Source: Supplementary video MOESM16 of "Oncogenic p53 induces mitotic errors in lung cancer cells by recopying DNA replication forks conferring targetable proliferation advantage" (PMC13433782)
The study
The authors ask how gain-of-function ("oncogenic") mutant p53 affects DNA replication, chromosome segregation and growth in human lung cancer cells, and how such cells respond to inhibitors of the checkpoint kinases Chk1 and ATM. H1975 cells naturally carry mutant p53-R273H; mock-depleted (shCT) and p53-depleted (shp53) versions are compared.

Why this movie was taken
It is one of a set filming both versions with vehicle, ATM inhibitor, Chk1 inhibitor or both. Here, p53-depleted (shp53) H1975 cells are treated with the Chk1 inhibitor MK8776 (legend: 10 µM for 24 h, then filmed). Cells stably express GFP-tagged histone H2B (green), which labels chromatin. Left: green channel alone; right: same field with green over a grey transmitted-light image. A green arrow in the first frame points to one cell; its meaning is not explained. Spinning-disc microscope; the figure legend gives 5 min per image, but the methods also mention 3 min, and no clock or scale bar is visible in the frames supplied.

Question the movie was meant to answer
How do p53-depleted cells behave over time under Chk1 inhibition, in terms of cell-cycle progression, division and survival?

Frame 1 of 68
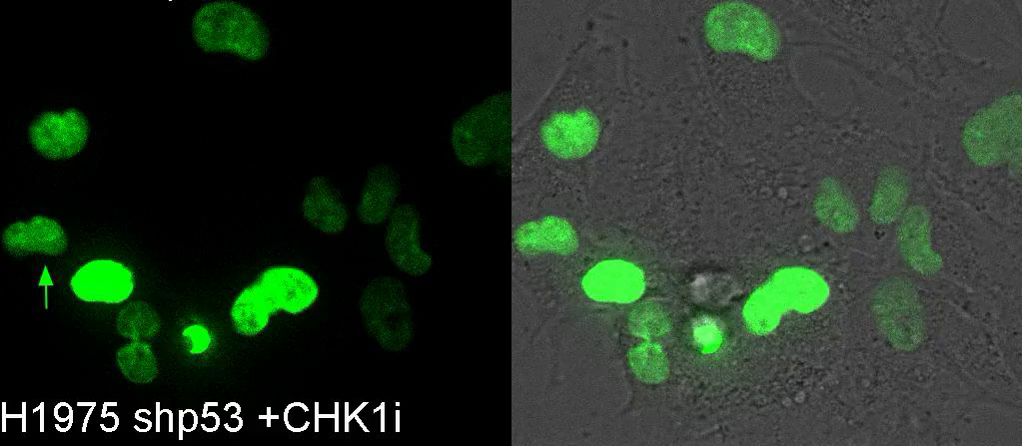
These H1975 lung cancer cells have been depleted of their own mutant p53-R273H and then held for about a day in a Chk1 inhibitor, so the frame opens on cells already living with a weakened checkpoint. Normally ATR activates Chk1 when replication forks stall. Chk1 then restrains origin firing, stabilises forks and, through Cdc25 and Wee1, keeps Cdk1 off until DNA is copied. Without it, cells can enter mitosis with damaged or under-replicated DNA. The movie asks whether these cells still cycle, divide cleanly and survive.

H2B-GFP marks the chromatin, and nearly every cell is in interphase, with decondensed chromatin in a smooth or lobed nucleus, including the arrowed cell; none shows a clear metaphase plate. Differences in brightness between cells probably reflect reporter expression more than cell-cycle stage.

Two signs of trouble predate filming. Two small, dim sister-like nuclei remain joined by a thin chromatin strand, which suggests a recent division that failed to separate all its DNA. Nearby, a shrunken, refractile cell has chromatin packed into a dense crescent, typical of apoptosis. The large bilobed bright nucleus could be one misshapen nucleus or two touching. One frame cannot tie any of these to the inhibitor.

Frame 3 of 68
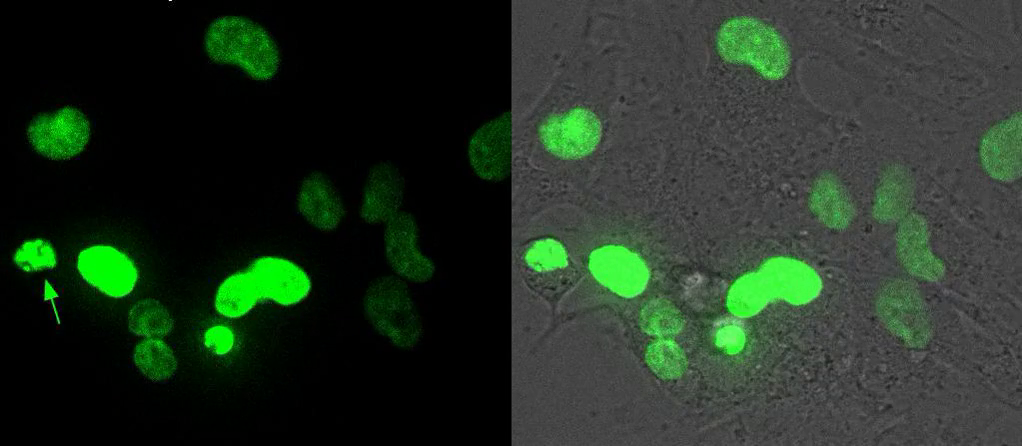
The arrowed cell is contracting and condensing its chromatin, either to start dying or to enter mitosis. Over two frames, about 6 to 10 minutes, its lobed nucleus loses roughly 40% of its projected area and becomes a smaller, clumped chromatin mass. Its H2B-GFP brightens even while neighbouring nuclei dim slightly in the middle frame, so the same histones are being packed more tightly. The cell body has pulled in to a teardrop with granular cytoplasm, its chromatin pushed to the blunt end and a thin tail still attached behind.

Cdk1–cyclin B activation could do this, with condensin compacting chromosomes as adhesions loosen. But prophase chromosomes usually thread and condense inside a nucleus that keeps its size until the envelope breaks down, and no threads or aligned plate are seen. Rapid nuclear shrinkage with cell contraction fits early apoptosis at least as well, although no blebs show yet. Whether Chk1 inhibition pushed this p53-depleted cell toward mitosis therefore stays open.

The other nuclei stay in interphase, the small sister-like pair remains in contact at its junction, and the second dying cell's chromatin stays condensed.

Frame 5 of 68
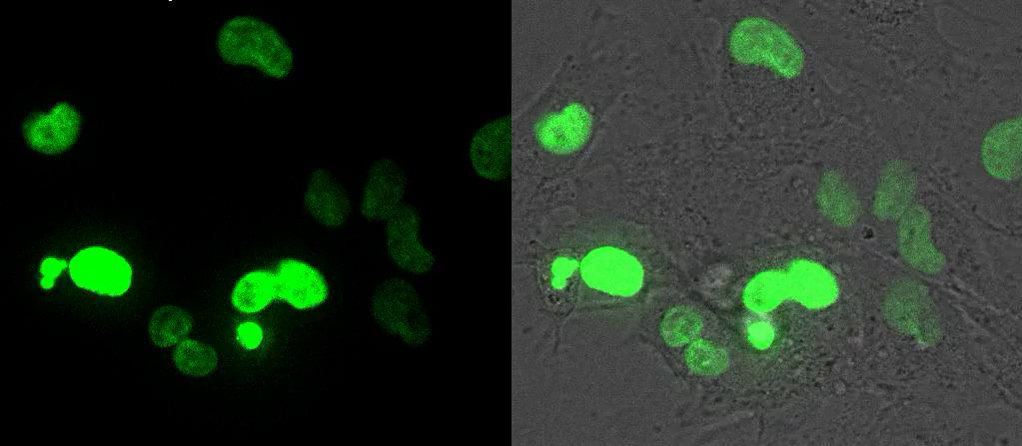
The arrowed cell is most likely dying. Within one frame interval (3 to 5 minutes), its clumped chromatin collapses into a few smooth, bright globules, which stay and shrink slightly by the next frame, while the cell body around them stays small and granular. Mitotic chromosomes would normally keep an irregular, arm-like texture and gather into a plate; smooth, unequal balls fit apoptotic pyknosis and nuclear fragmentation. The cell may have died from interphase, or in early mitosis before aligning its chromosomes.

Caspases probably drive this by cutting lamins and releasing the nuclease CAD, although no caspase marker is present. Because these cells have little p53, and what they had was mutant, the death probably does not depend on wild-type p53. In other tumour cells, losing Chk1 during replication stress triggers caspase-3-dependent apoptosis whether or not p53 is functional (PMC2607051). One cell cannot show that Chk1 inhibition caused this death.

The other dying cell's crescent closes into a smaller, rounder mass, consistent with continuing pyknosis. The remaining nuclei stay in interphase, and the small sister-like pair stays in contact.

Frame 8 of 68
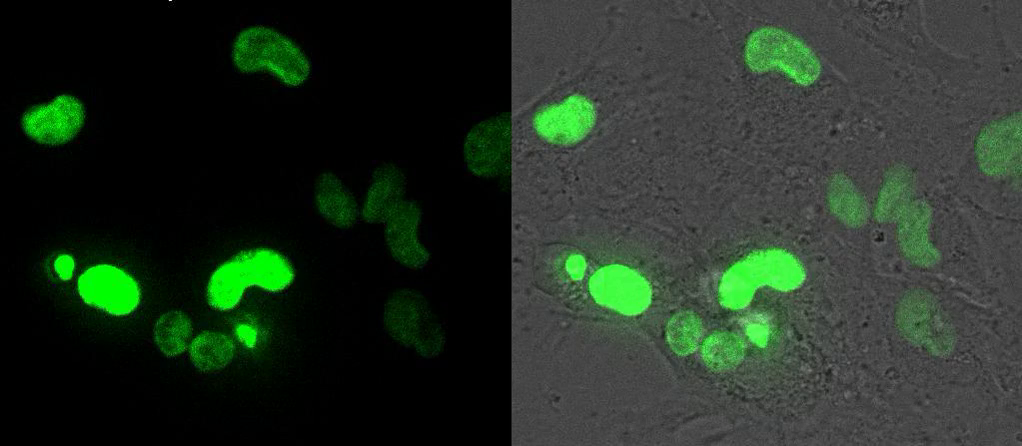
The arrowed cell goes on dying, and its body now blebs and begins to swell. Between frames 5 and 6 its cluster of chromatin globules gives way to one compact ball, which persists for the rest of this 9 to 15 minute interval. The fragments may have merged, or some may have left the focal plane. At the same time a clear bleb pushes out from the side away from the oval nucleus and enlarges in each frame, while the granular cytoplasm stays crowded near the ball. Apoptotic blebbing would do this as actomyosin contraction tears the cortex from the membrane; the enlargement could also be the start of osmotic swelling. A faint H2B-GFP haze lies on the ball's bleb side, possibly nucleosomes released by DNA cleavage. No plate or anaphase has appeared.

The second dying cell's chromatin shrinks into a smaller, angular remnant, also with a dim haze, consistent with late apoptosis.

The large bilobed nucleus turns and bends as one unit, its neck filling out into a smooth kidney shape. That favours a single misshapen nucleus over two touching ones; failed segregation or a deformable lamina could explain it. The sister-like pair pivots but stays in contact, with no connecting strand resolved. The surviving cells remain in interphase, none visibly entering mitosis.

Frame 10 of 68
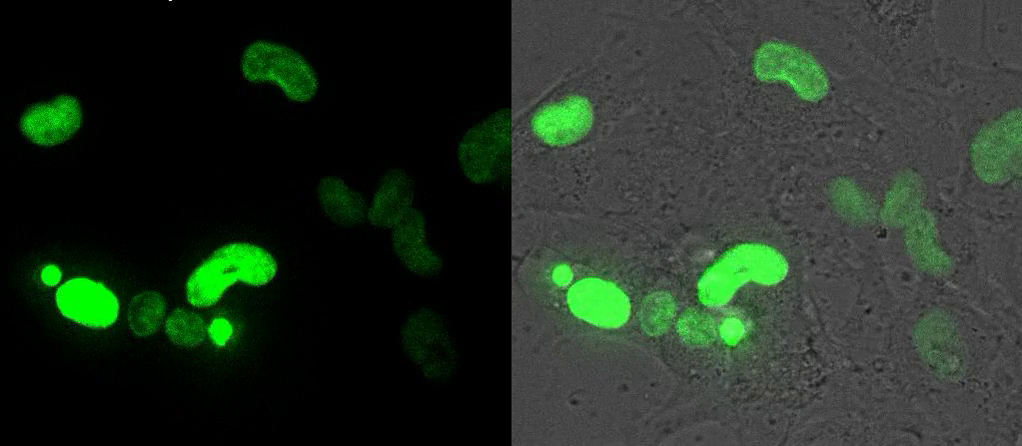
The dead arrowed cell keeps swelling while its chromatin stays condensed. Its clear bleb broadens into a pale, rounded body beside the oval nucleus. The chromatin ball becomes smoother and rounder, and its H2B-GFP haze no longer hugs the ball but spreads thinly into the swollen body, as expected if released chromatin diffuses through a cell whose cytoplasm is taking up water. The angular remnant of the other dead cell looks slightly rounder and broader, probably through tumbling or focus, since collapsed chromatin should not re-expand.

The sister-like pair shifts toward the bright oval nucleus without visibly separating, and the remnant travels with it, perhaps stuck to the same cell. Other nuclei move in different directions, so this is not just stage drift.

The kidney-shaped nucleus straightens slightly, and a dark slit opens near its concave side. This is probably a fold or a chromatin-poor nucleolus, previously hidden by the saturated signal, and it fits one deformable nucleus. The surviving cells stay in interphase; none condenses its chromosomes, but 6 to 10 minutes is too short to infer arrest.

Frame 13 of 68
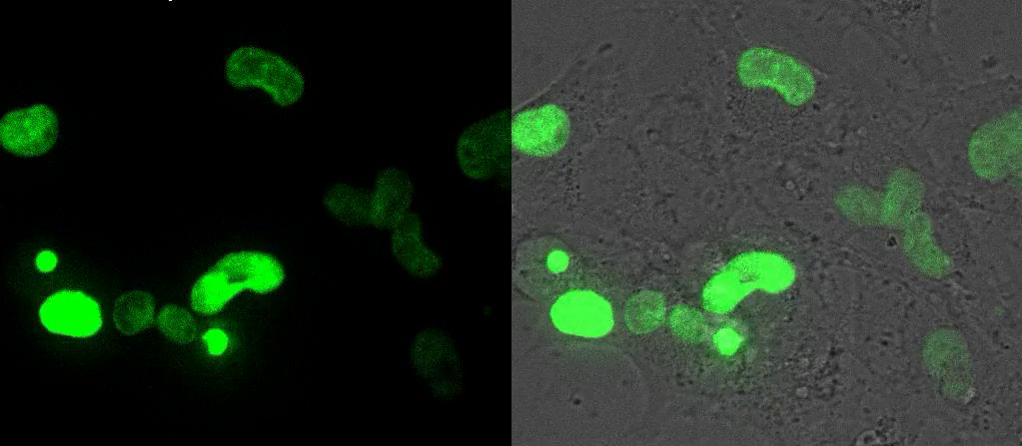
The dead arrowed cell's body has ballooned into a pale, rounded sac wider than the neighbouring oval nucleus is long. The H2B-GFP haze inside it is now plainly stronger than the glow around that nucleus, while the chromatin ball hardly changes, so released histones or nucleosomes are filling a swelling corpse whose condensation is complete. This fits progression toward secondary necrosis; in other cells caspase-3 cleaves gasdermin E, which drives such ballooning (PMC5216131). No permeability dye or caspase marker tests it here.

The surviving cells keep moving in interphase, and over these 9 to 15 minutes none condenses its chromosomes. The cell nearest the field edge migrates outward, its nucleus starting to leave view, while the bright oval nucleus moves away from the chromatin ball.

The sister-like pair follows the oval nucleus and a narrow gap opens between the two, with no chromatin strand visible. They may still share one cytoplasm. The angular remnant lags behind them, which weakens my suggestion that it is stuck to the same cell.

The kidney-shaped nucleus keeps its chromatin-poor slit, now wider, favouring a real fold or nucleolus. Among the three dim clustered nuclei, one closes against its neighbour; without membrane labelling, a multinucleated cell and crowded neighbours look alike.

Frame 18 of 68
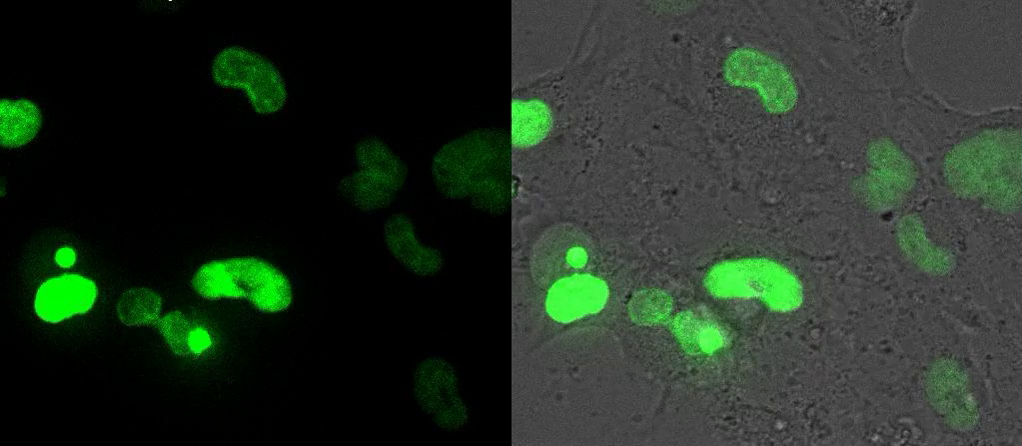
The surviving cells crawl and reshape their nuclei in interphase, and over these 15 to 25 minutes none condenses its chromosomes or divides. The cell at the opposite edge from the departing one moves inward, exposing a very large, dim, indented nucleus. Its size suggests polyploidy, perhaps from a failed division, but DNA content is not measured.

Around the arrowed cell's unchanged chromatin ball, the ballooned cell body keeps its rounded outline and its faint, even H2B-GFP haze, which still stops at that outline. Released histones or nucleosomes are therefore largely held in, and the swollen membrane has not visibly ruptured.

The sister-like nuclei close their gap and again meet at a narrow point, perhaps tethered or sharing one cytoplasm. The angular remnant drifts away, returns and comes to overlap one of them; the neighbour may be engulfing it, or it may simply lie on top.

Of the three dim nuclei, two overlap into one lobed outline while the third separates, making a single three-nucleus cell less likely.

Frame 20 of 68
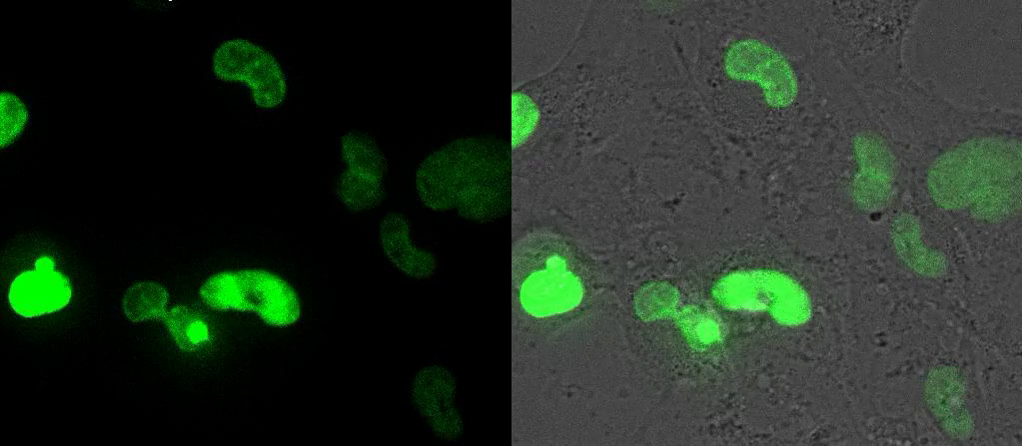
The dead arrowed cell is probably being carried by its living neighbour. Over these 6 to 10 minutes its chromatin ball and the bright oval nucleus shift together, and the gap between them closes until they overlap. The ball stays compact and keeps its faint H2B-GFP haze, so this is a change of position rather than renewed chromatin breakdown. The corpse may be stuck to, lying on or being engulfed by the neighbour; without a membrane marker these look alike.

The sister-like nuclei now taper toward each other, joined by a short H2B-GFP-positive neck. This strengthens the case for a persistent chromatin bridge, as incompletely replicated or tangled DNA could leave, although overlapping nuclear edges remain possible. The angular remnant now lies within one nucleus's outline and moves with it, again favouring attachment or uptake.

The very large nucleus shows more of its lobed outline as its cell moves inward. No surviving cell enters mitosis.

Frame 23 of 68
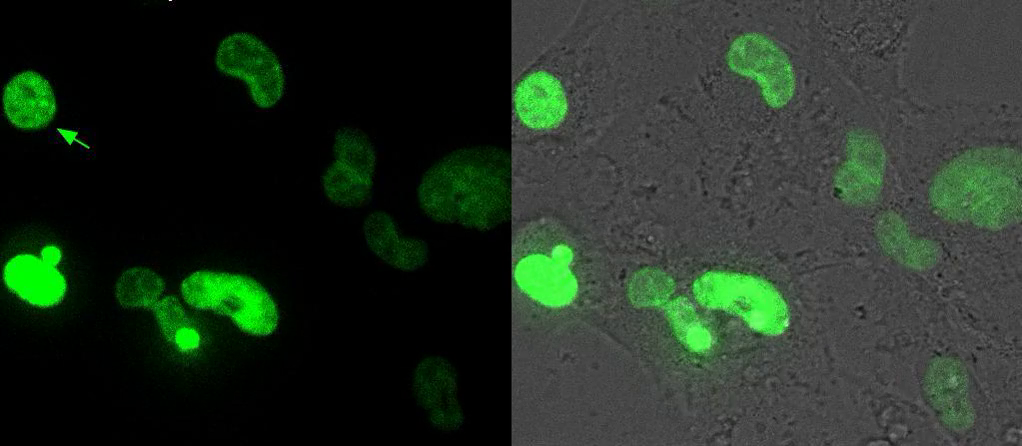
The newly arrowed cell, re-entering at the field edge, may be starting mitosis. Over 9 to 15 minutes its fairly smooth H2B-GFP pattern turns into coarse clumps with chromatin-poor gaps, and a notch seen one frame earlier is gone as the nucleus rounds up. This fits early prophase, when rising Cdk1 activity and condensin compact chromosomes inside a still-closed envelope; its sharp, rounded, full-sized outline suggests no breakdown yet. I hold this loosely: a focus change as the nucleus moves into view could also reveal texture, and early apoptosis is possible, though the nucleus has not shrunk and nothing has collapsed into smooth globules.

The first arrowed cell's chromatin ball slides around the oval nucleus beside it and ends at its edge, still inside its own hazy body. The two keep close contact, but the ball's changing position on the nucleus favours a corpse lying against or over a moving neighbour more than one fixed inside it. The other remnant slides from over one sister-like nucleus to its far tip, so it probably lay above or below that nucleus. The neck between the sisters persists. Other nuclei remain in interphase.

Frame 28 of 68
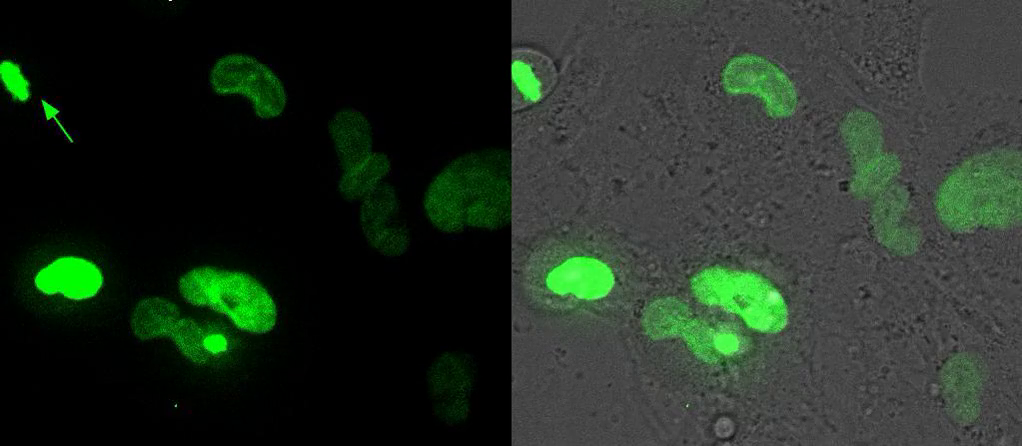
The newly arrowed cell is in mitosis, which confirms the tentative prophase call. Its chromatin first sharpens into threads with wide clear gaps inside a still-rounded nucleus. One frame later that outline gives way to a compact, knobbly mass, so the nuclear envelope has probably broken down. By the next frame the chromosomes form a bar, seen edge-on in a rounded cell and still present now, consistent with a metaphase plate.

Alignment within about 3 to 5 minutes of that compact mass suggests that a working spindle captures and centres most chromosomes quickly. So at least one p53-depleted cell under Chk1 inhibition reaches metaphase without an obvious prometaphase delay. The field edge cuts off part of the plate, so stray chromosomes could be missed, and anaphase has not begun.

The first dead cell's chromatin ball merges with the oval nucleus's saturated outline, still suggesting attachment or uptake. The sister-like nuclei remain joined. The third dim nucleus rejoins its pair, reopening the possibility of one multinucleated cell.

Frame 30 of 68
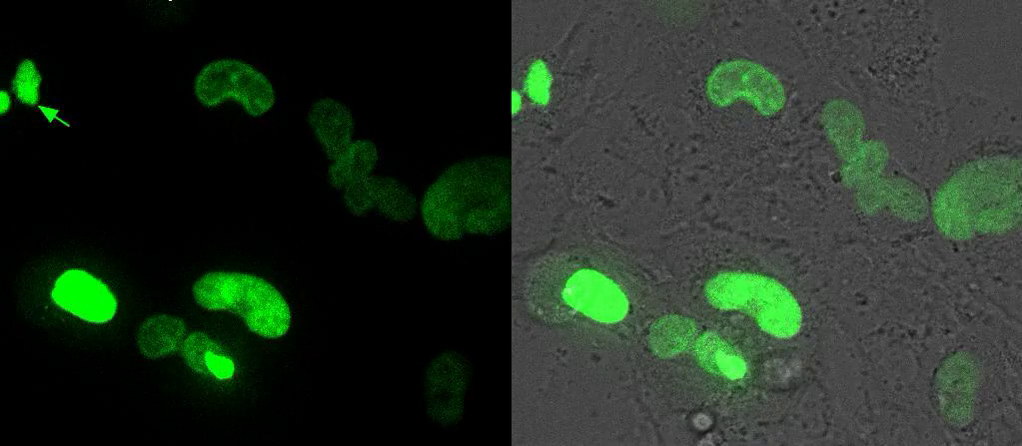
The arrowed cell has left metaphase and separated its chromosomes. Within one interval of the plate (3 to 5 minutes), the chromatin in view becomes a compact, notched bar only about two-thirds the area of the plate, although the plate was cut off by the field edge and this bar is not. The rounded cell outline around it has also become smaller and narrows toward the edge. Together these fit late anaphase or telophase, with the sister set just out of view and a cleavage furrow probably closing between them. One interval later the second H2B-GFP mass appears alongside, and the fully visible one is broader, grainier and less intense, as expected when APC/C has activated separase, Cdk1 activity falls and chromatin decondenses. The rounded outline is gone, suggesting respreading.

No bridge spans the gap, but part of the sister mass is cut off and the furrow itself is not seen, so equal segregation and completed cytokinesis remain unproven.

The junction between the sister-like nuclei thins and they look more like two rounded bodies, weakening the persistent-bridge interpretation. The kidney-shaped nucleus's slit opens into its concave side and disappears, favouring a fold over a nucleolus. The dim cluster now shows about four lobes, consistent with multilobed or multiple nuclei.

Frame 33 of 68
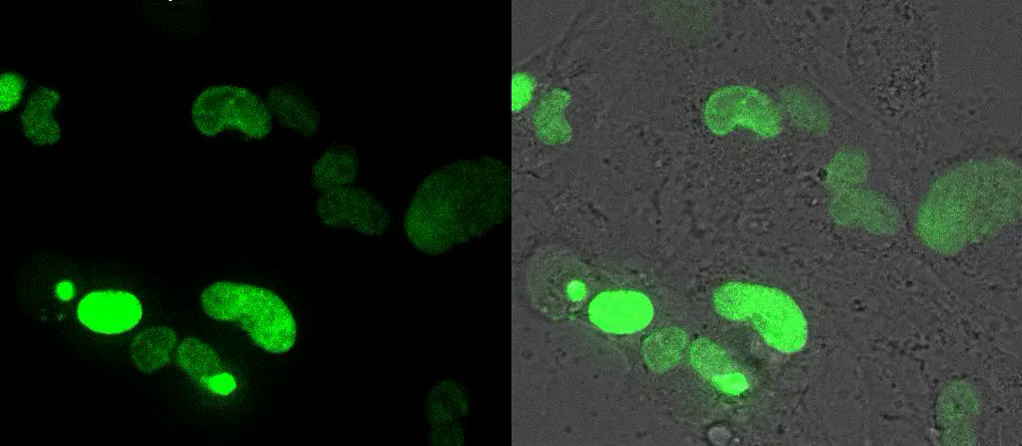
The recently divided cell's chromatin is rebuilding into interphase nuclei, which supports the earlier anaphase reading. Over these 9 to 15 minutes, the fully visible daughter mass loses its compact shape, dims and spreads into a grainy, indented nucleus, as expected when Cdk1 activity falls, chromosomes decondense and the envelope re-forms. Its sister comes further into view as a brighter, rounder body, with no bridge between them. The pair's persistence makes fragmentation of a dying cell unlikely. The daughter's indentation could be a normal early-G1 shape or uneven chromosome gathering; equal segregation and cytokinesis remain unproven.

The first dead cell's chromatin ball emerges from the oval nucleus's tip and separates within its own rounded, faintly H2B-GFP-filled body, so the earlier merging was overlap and engulfment is less likely. One dim nucleus leaves its cluster and travels to the curved nucleus nearby, indicating a separate migrating cell rather than part of one multinucleated cell. The small sister-like nuclei stay apart by a narrow gap.

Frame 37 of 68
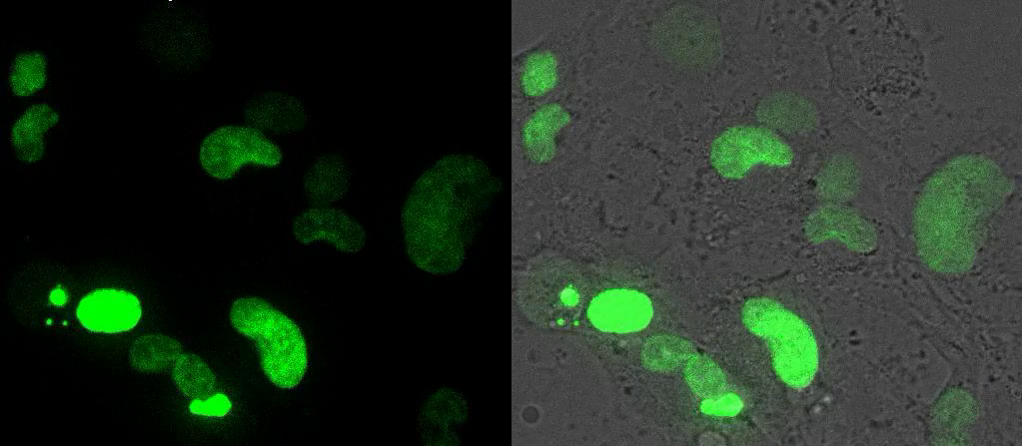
The divided cell now shows two complete daughter nuclei, because the second has moved fully into view. Over these 12 to 20 minutes it dims and turns grainy like its sister, as expected when chromosomes decondense in early G1. The two look broadly similar in size and no H2B-GFP bridge joins them, so grossly unequal segregation is unlikely. Small chromosome losses, and whether cytokinesis is complete, cannot be judged. At least one p53-depleted cell therefore completes nuclear division under Chk1 inhibition.

The very large nucleus is now almost wholly visible as one indented body, which still suggests polyploidy without proving it. The small sister-like nuclei touch again, one tapering toward the other, so a tether remains possible but unproven.

In the first dead cell, two small chromatin globules sharpen beside the main ball; faint specks were already there, so refocusing or drifting may explain this better than new fragmentation. The other remnant becomes two-lobed, through tumbling or late break-up. No other cell enters mitosis.

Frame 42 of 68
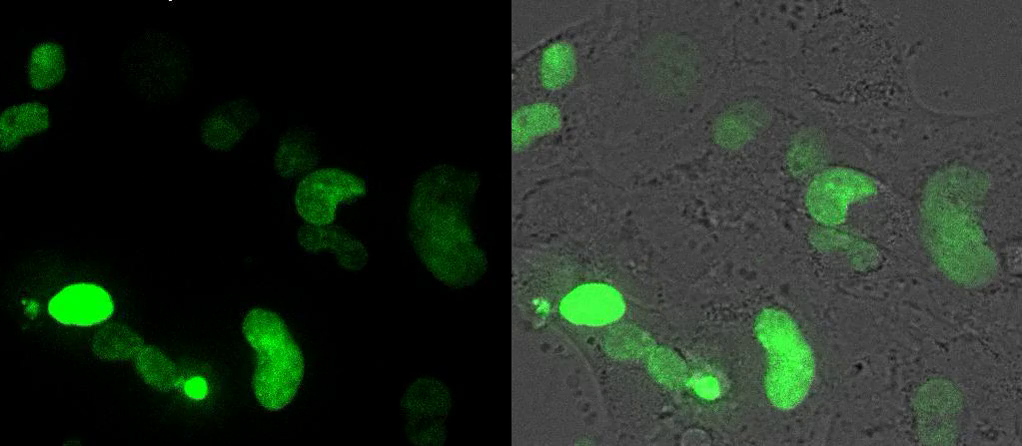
The surviving cells crawl over or under one another, and such overlap can mimic multinucleation. Over these 15 to 25 minutes the curved nucleus travels across its dim neighbour, overlaps it and emerges on the far side, bending into a deep C as it goes. The deformation suggests a pliable lamina, or squeezing by neighbours.

The first dead cell's chromatin changes appearance late in the interval. Its ball and two satellites persist at first; the ball then meets the edge of the oval nucleus and, within one interval, only a dimmer cluster of grains is seen. A corpse that tumbles, slides under the saturated nucleus or leaves focus would look like this. Nuclease digestion could also break it up, but chromatin that has stayed condensed for so long would have to disperse in 3 to 5 minutes, so I favour movement. The other remnant's second lobe disappears and returns before ending as one ball, which tumbling explains better than break-up.

The two daughters remain in interphase and drift apart without a visible bridge, consistent with independent cells. The small sister-like nuclei stay in contact, and no other cell enters mitosis.

